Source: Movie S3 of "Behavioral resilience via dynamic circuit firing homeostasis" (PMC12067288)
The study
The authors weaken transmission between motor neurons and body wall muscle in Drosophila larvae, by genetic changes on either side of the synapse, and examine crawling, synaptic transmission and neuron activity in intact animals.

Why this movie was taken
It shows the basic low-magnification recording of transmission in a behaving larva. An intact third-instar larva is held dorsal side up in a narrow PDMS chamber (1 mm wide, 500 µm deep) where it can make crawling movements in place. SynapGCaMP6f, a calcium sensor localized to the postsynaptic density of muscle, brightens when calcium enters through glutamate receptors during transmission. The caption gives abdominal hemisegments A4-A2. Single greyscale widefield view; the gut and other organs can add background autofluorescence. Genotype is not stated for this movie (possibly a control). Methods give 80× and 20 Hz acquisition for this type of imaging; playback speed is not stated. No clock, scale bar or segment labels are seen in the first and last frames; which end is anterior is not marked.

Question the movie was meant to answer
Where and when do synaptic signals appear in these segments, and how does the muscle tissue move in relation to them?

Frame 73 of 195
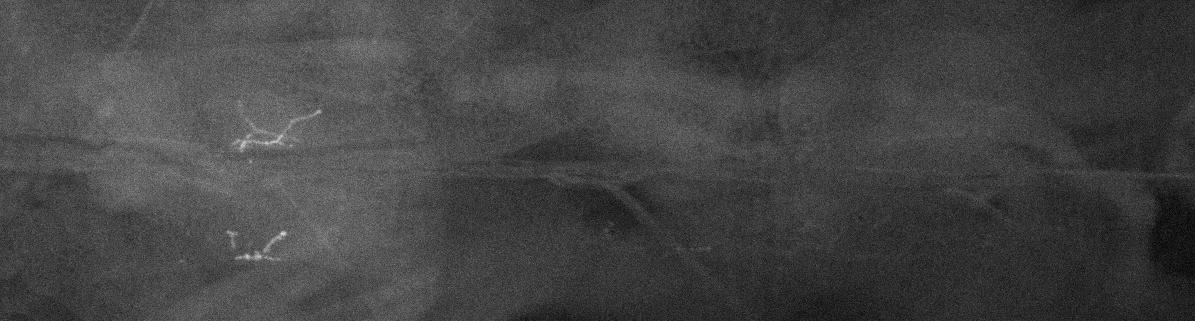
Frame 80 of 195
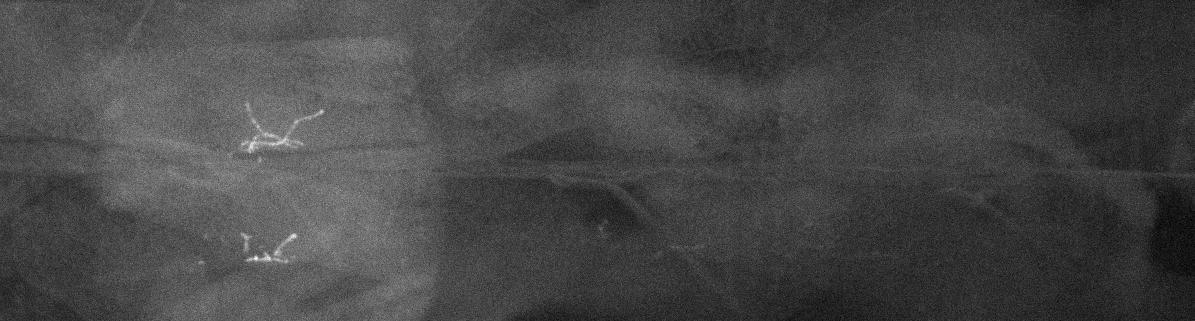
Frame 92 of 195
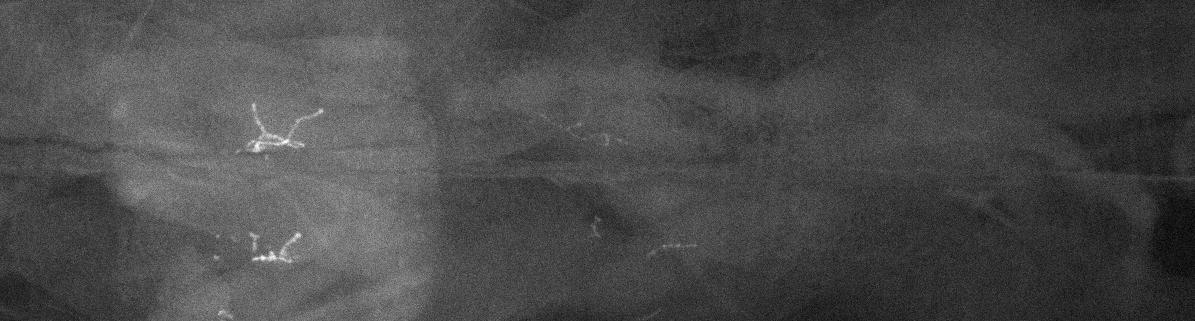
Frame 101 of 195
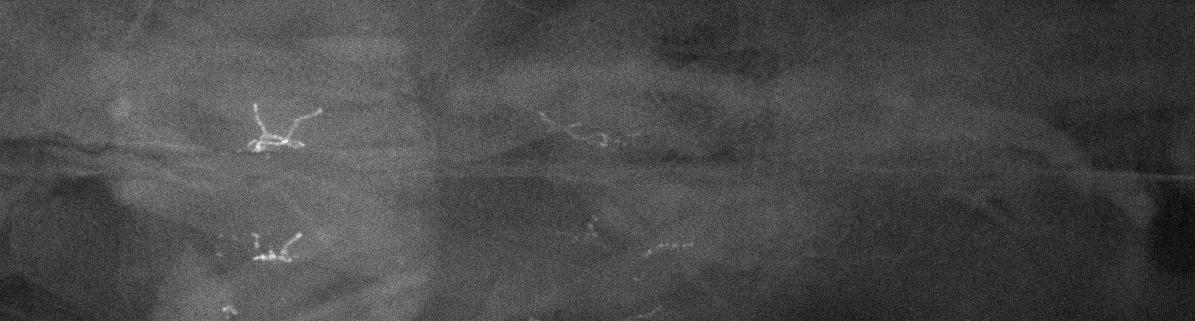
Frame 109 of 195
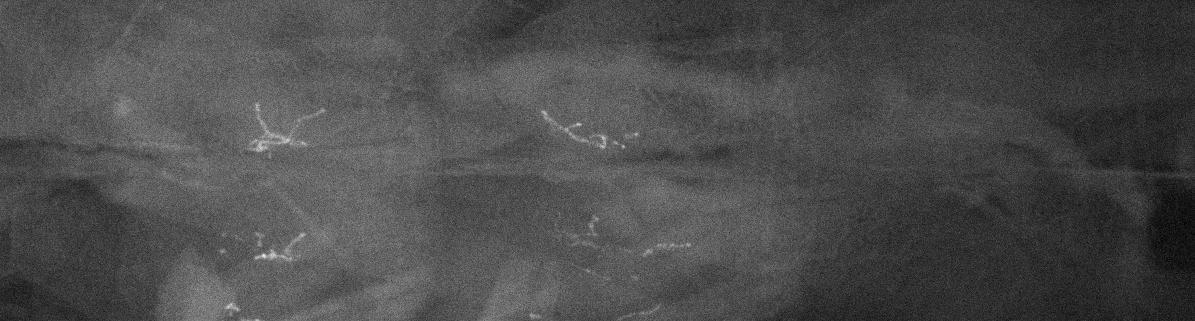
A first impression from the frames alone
A second set of branches joins the terminal close to the time the muscle block glows and shortens, in all three segments. Seen: in the first segment the chain has its original arms from frame 37, and fine extra branches appear at about 70-73 as the segmental glow starts, with shortening by 80. In the second, the side branch and the far inner arm extend at about 115-119 while the glow rises and shortening has just begun. In the third, a fine outer branch appears at about 141-145, just before the glow and shortening at 147. The early chain alone, lit for tens of frames, comes with little glow or movement. Inference: a first, tonic-like input may pre-tension the muscle, and a later, perhaps phasic input may coincide with the force-producing phase. This two-step sequence repeats across segments and bears on how weakening transmission would affect crawling.

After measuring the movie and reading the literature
Neighbouring nerve endings switch on in sequence
In one forward wave of a crawling fly larva, in each of three body segments, one set of nerve endings on the upper dorsal muscles lit first and a second, interlaced set joined about one second later, near the time the segment shortened, which resembles the known stepwise recruitment of motor neurons.

Untested first: nothing in these movies labels axons or silences an input, so who the late arms belong to, and whether they add force, cannot be decided here.

What is seen: in 3 of 3 segments, in one wave of one larva, the upper terminal is built of two interlaced sets of arms that do not light together. The first set crosses threshold at frames 41-50, 99-100 and 122, the second at 73, 114 and 139-142. SI Fig. S3A appears to show the same wave, from a control at 20 fps, giving a lag of 0.7 to 1.6 s. Bouton-free lines stay flat at the onset. One reading went the other way: the far late arm of segment 2 gave 102, probably from a neighbouring early bouton.

The link to movement is looser than reported. Terminals start to move at about 66, 110 and 144. Late arms come after this in two segments and before it in one. Early arms are already at about half to three quarters of peak, glow is up by over a third, and both keep rising. In segment 1 the chain keeps its length while the early arms brighten, so no pre-shortening is seen; tension is not measured.

Focus matters too. In segment 1 the late arm is blurred at first and sharpens from 8.6 to 4.1 pixels; segment 3 sharpens mildly and segment 2 not clearly. Refocusing therefore colours the exact onset but does not account for all three segments.

The late arms end at 0.62-1.19 of early-arm brightness and do not switch off sooner. In Movie S4 a fine set, absent in the first bout and present in the second, reaches only 0.17-0.27 of its bright neighbour; that looks like late Is recruitment. The S3 arms look more like a second Ib neuron, perhaps muscle 1 after muscle 9, as in Zarin's forward groups. The earlier step of that order, lower chain before upper, is clear in only 1 of 3 segments, so I hold this at about 55%, with Is at 25%.

Movie S2 shows the stagger clearly in 1 of 2 segments and weakly in the other.

Either identity is known biology. Dorsal muscle recruitment order is published, and a review states that Ib precedes Is and mainly drives contraction, against the proposed phasic force step. The source plots Ib and Is bouts but not this lag. The practical lesson, an inference, is that a region drawn over a whole terminal at low magnification can mix inputs with different onsets.

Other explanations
(a) Late arms are the phasic Is input, MNISN (about 25%). For: Is is recruited after Ib in published work; S4 shows fine boutons absent in bout 1 (1.0 and 0.5, at control level 0.6) and present in bout 2 (11.0 and 14.4). Against: S3 late arms reach near-Ib brightness and do not end early. Higher release probability of Is or depth differences could raise brightness, so not excluded.
(b) Same axon, made visible by refocusing or threshold crossing (about 15%). For: segment 1 late arm sharpens from 8.6 to 4.1 px, segment 3 mildly. Against: segment 2 shows no clear sharpening; signal still rises about threefold in peak height after segment 1 reaches 5.8 px; early arms a few pixels away are sharp throughout; same staggering in one S2 segment.
(c) A mixture of second Ib and Is (remaining few percent; some fine filaments near the hub could be Is).
(d) Diffuse glow revealing fixed structure: not supported, 0 of 3 control lines cross at the onset.

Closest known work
Nearest opened: PMC6994239 (Zarin 2019, passages). Same: sequential recruitment of dorsal longitudinal muscles in a forward wave (F1 includes 2, 10; F2 includes 9; F3 includes 1). Differs: whole-muscle calcium in first and second instar, not postsynaptic arms.
PMC7772194 (review, passages): citing Newman 2017 and Schaefer 2010, Ib neurons are engaged earlier than Is in locomotion and Ib is the primary driver of contraction. Same: two-step Ib then Is. Differs: runs against a later phasic force step.
PMC12067288 (source, opened): Ib and Is bouts, no lag measured in what I read.
PMC11725921 (passages): same reporter; no Ib-versus-Is onset sequence in the passages read.
Newman 2017 was not found by search; PMC2944697, tried for Schaefer 2010, is not in the open collection. Both known here only through the review.
Left as new: only the visible split inside one low-magnification SynapGCaMP6f terminal and its 0.7-1.6 s lag in one wave.

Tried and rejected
Glow as cause of the arms (control lines). Splicing or saturation. A fixed late-arm-before-shortening order (signs differ). A first-pass segment 2 late-arm ROI was misplaced and flat, then re-placed. Visible pre-shortening by early input: segment 1 chain length stayed 78-80 px over frames 48-70 while early arms rose; isometric tension cannot be measured. Pure refocusing: supported in part for segment 1, mildly for segment 3, not for segment 2. My earlier statement that the lower chain always leads is withdrawn: clear in 1 of 3. My earlier S2 lag of 6-11 frames by eye becomes 6 and 2 frames by threshold.

